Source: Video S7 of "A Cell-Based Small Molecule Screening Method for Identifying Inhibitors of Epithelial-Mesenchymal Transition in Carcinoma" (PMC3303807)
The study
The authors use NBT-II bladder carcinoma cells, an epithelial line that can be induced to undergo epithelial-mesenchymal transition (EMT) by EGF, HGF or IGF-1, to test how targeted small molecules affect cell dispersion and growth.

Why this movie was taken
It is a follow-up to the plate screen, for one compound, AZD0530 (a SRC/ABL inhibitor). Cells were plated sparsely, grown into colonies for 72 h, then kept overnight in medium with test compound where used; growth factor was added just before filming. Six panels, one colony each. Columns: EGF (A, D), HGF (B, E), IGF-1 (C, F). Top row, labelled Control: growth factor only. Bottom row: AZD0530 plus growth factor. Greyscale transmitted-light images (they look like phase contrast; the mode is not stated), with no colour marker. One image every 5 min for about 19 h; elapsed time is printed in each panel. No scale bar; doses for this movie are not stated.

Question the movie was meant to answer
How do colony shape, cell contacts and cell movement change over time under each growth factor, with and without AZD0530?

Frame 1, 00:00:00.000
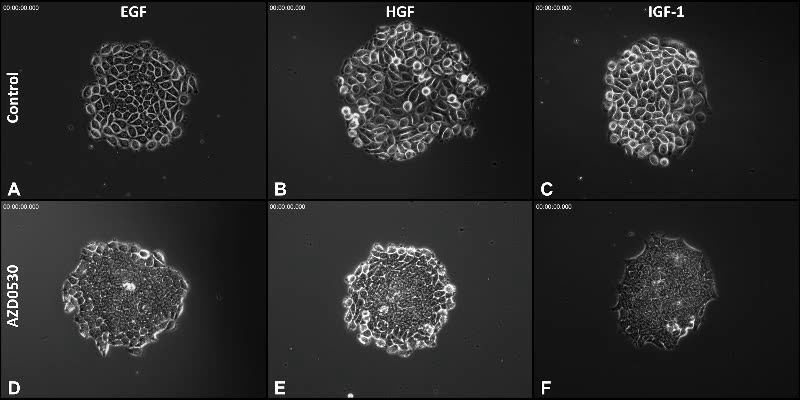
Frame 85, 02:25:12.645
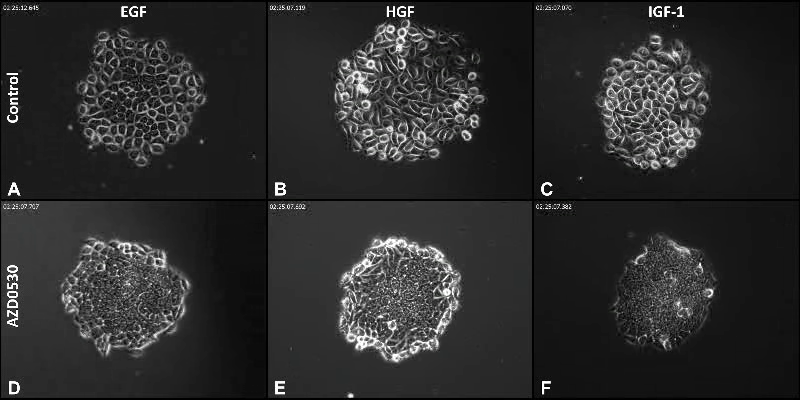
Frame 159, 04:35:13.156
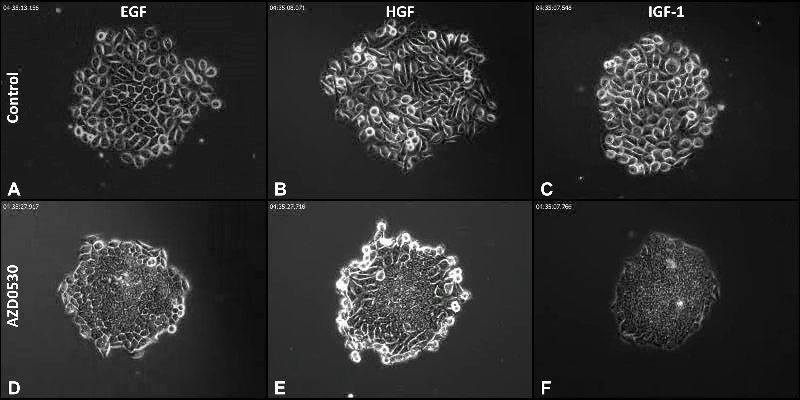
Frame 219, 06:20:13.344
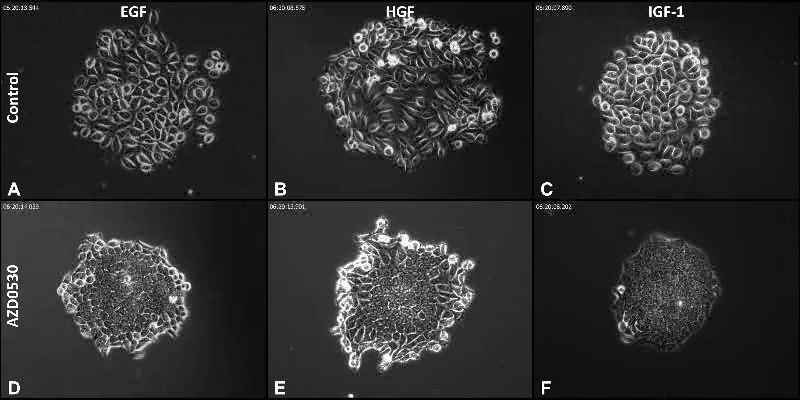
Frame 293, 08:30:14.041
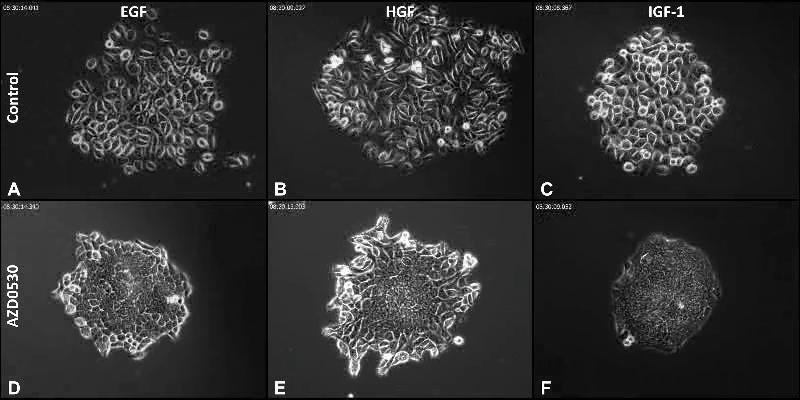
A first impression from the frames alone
HGF drives anchored radial spreading under AZD0530, while EGF and IGF-1 spreading is held back. Seen: the outline turns from a smooth disc into radial chains and area roughly doubles, mostly by frame 331, as fast as the HGF control, with almost no cells leaving. The EGF and IGF-1 drug colonies gain only about a quarter and a fifth. Inference: MET may drive crawling by a SRC/ABL-independent route, while junction release needs SRC/ABL. This would separate two steps usually grouped as scattering. One colony per condition and unknown drug potency leave incomplete inhibition or colony variation open.

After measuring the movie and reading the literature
HGF colony still spreads, stays joined under AZD0530
The one filmed bladder-cancer colony given the SRC/ABL blocker AZD0530 plus HGF doubled its area in rays without visibly shedding cells, while the single EGF and IGF-1 drug colonies grew by about a quarter and a fifth; why is untested, and incomplete drug block is simpler than a SRC-independent crawling route.

NBT-II colonies under HGF normally loosen, crawl and separate. The single colony given HGF with AZD0530 does only part of this. Its smooth disc becomes radial chains and its area grows 2.1-fold; it is already 1.8-fold by frame 331. The one EGF and one IGF-1 drug colony grow 1.24- and 1.21-fold. To frame 331 its edge advances about as far as the HGF control (20 against 22 pixels); afterwards the control goes further and leaves the field. I saw no cell leave: the separate objects located come from outside the view. Gaps in the outline are 1.1%, against 8.8% in the HGF control, though two or three pieces join only after small gaps are closed. The description holds for 1 of 1 colony.

The mechanism is untested. No dose series, phospho-SRC readout, junction imaging or drug-alone panel was filmed, and none of the five companion movies opened contains AZD0530.

Evidence in the paper leans against a SRC/ABL-independent crawling route. In its screen HGF is the least suppressed arm at 1.67 uM (30%, against 15% and 11%) but is fully suppressed at 6.67 uM (-11%), using a nuclear-spread measure that should count joined spreading. Slower growth may contribute. Bosutinib and PP2 can also stop HGF dispersion. Joined HGF expansion larger than the EGF and IGF-1 arms also appears with A83-01 and GDC-0941, but not the MEK inhibitor: 2 of 3. The untreated IGF-1 control doubles with few gaps too. One MET-inhibitor colony stays round, growing 1.52-fold.

The likeliest account, at about even odds, is partial inhibition of a strong MET response with reinforced contacts; AZD0530 raises E-cadherin with HGF. Three results count against it. The HGF and EGF IC50 values are nearly equal (510 and 560 nM). For GDC-0941 the screen shows HGF most suppressed while its video shows HGF expanding most. And the drug colonies differ at frame 1, with control panels reused between videos, so colony variation stays open. Saracatinib acting on EGFR, seen in lung cancer cells, could add to the contrast.

The paper says only that all three responses were inhibited. Separating HGF-driven motility from dissociation is known, and ABL's role in HGF scattering is shown in MDCK. What is left as new is the anchored radial form in one colony at an unstated dose. Replicates across doses, with phospho-SRC and phospho-EGFR and separate scores for area and detached cells, would decide.

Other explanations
(1) SRC/ABL-independent MET crawling, junction release needing SRC/ABL: about 15%. For: E against D and F; the one MET-inhibitor colony stays round. Against: full suppression at 6.67 uM and by bosutinib and PP2, all dispersion values with drugs that have other targets; joined expansion also under A83-01 and GDC-0941 (2 of 3); the IGF-1 control doubles in area with 0.6% gaps and no drug, so joined spreading needs no SRC block. (2) Colony, well or run variation: about 28%. For: n=1 each; D, E, F differ at frame 1; panels reused between videos; screen and video disagree for GDC-0941. Against: the E/D contrast is far above segmentation error, and the AZD0530 screen ranks HGF highest at 1.67 uM. (3) EGF arm held down by saracatinib acting on EGFR: about 5% as sole cause. For: it reduced EGFR activation in live lung cancer cells. Against: does not explain the IGF-1 arm. (4) Growth alone or segmentation: about 2%; rays move outward and thresholds agree.

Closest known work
Nearest: PMC3303807 (opened), the same experiment: reports inhibition and dose data; left as new is one colony's joined, radial, residual HGF spreading and its contrast with EGF and IGF-1. PMC4422589 (opened, passages): ABL inhibitors or ABL knockdown suppress HGF scattering of MDCK, judged by E-cadherin junction disruption, and act through Rho contractility; different cells, no anchored radial spreading in the passages read. PMC4059965 (opened, passages): PAK6 is needed for HGF-driven cell-cell dissociation; similar separation of steps, different kinase. PMC2764384 (opened, passages): knockdowns split HGF scattering into contact-loss and motility defects, so step separation is prior art. PMC4694888 (opened, passages): saracatinib reduces EGFR activation in live lung cancer cells. Abstract only: PMC5379206, HGF straightens collective expansion of MDCK islands; PMC4480700, active Src can stabilise junctions and collective movement. Older NBT-II work on Src and scattering was searched for and not found in the open set, so prior reports may exist.

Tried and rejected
Segmentation artefact: rejected, thresholds 4, 5, 7 agree. Bright objects at top left of E as shed cells: rejected, they enter from outside. Texture-based core size: noisy and truncated, not used. Counting separated pieces in controls: uninformative, since closing and filling merge neighbours; gap fraction does detect the scattered HGF and EGF controls but misses gaps of a few pixels. HGF escape as a general property of SRC inhibitors: rejected, at 1.67 uM PP2 leaves EGF least inhibited (98%, HGF 55%) and PP1 too (47%, HGF 34%). HGF escape under every pathway inhibitor: rejected, absent with PD0325901.

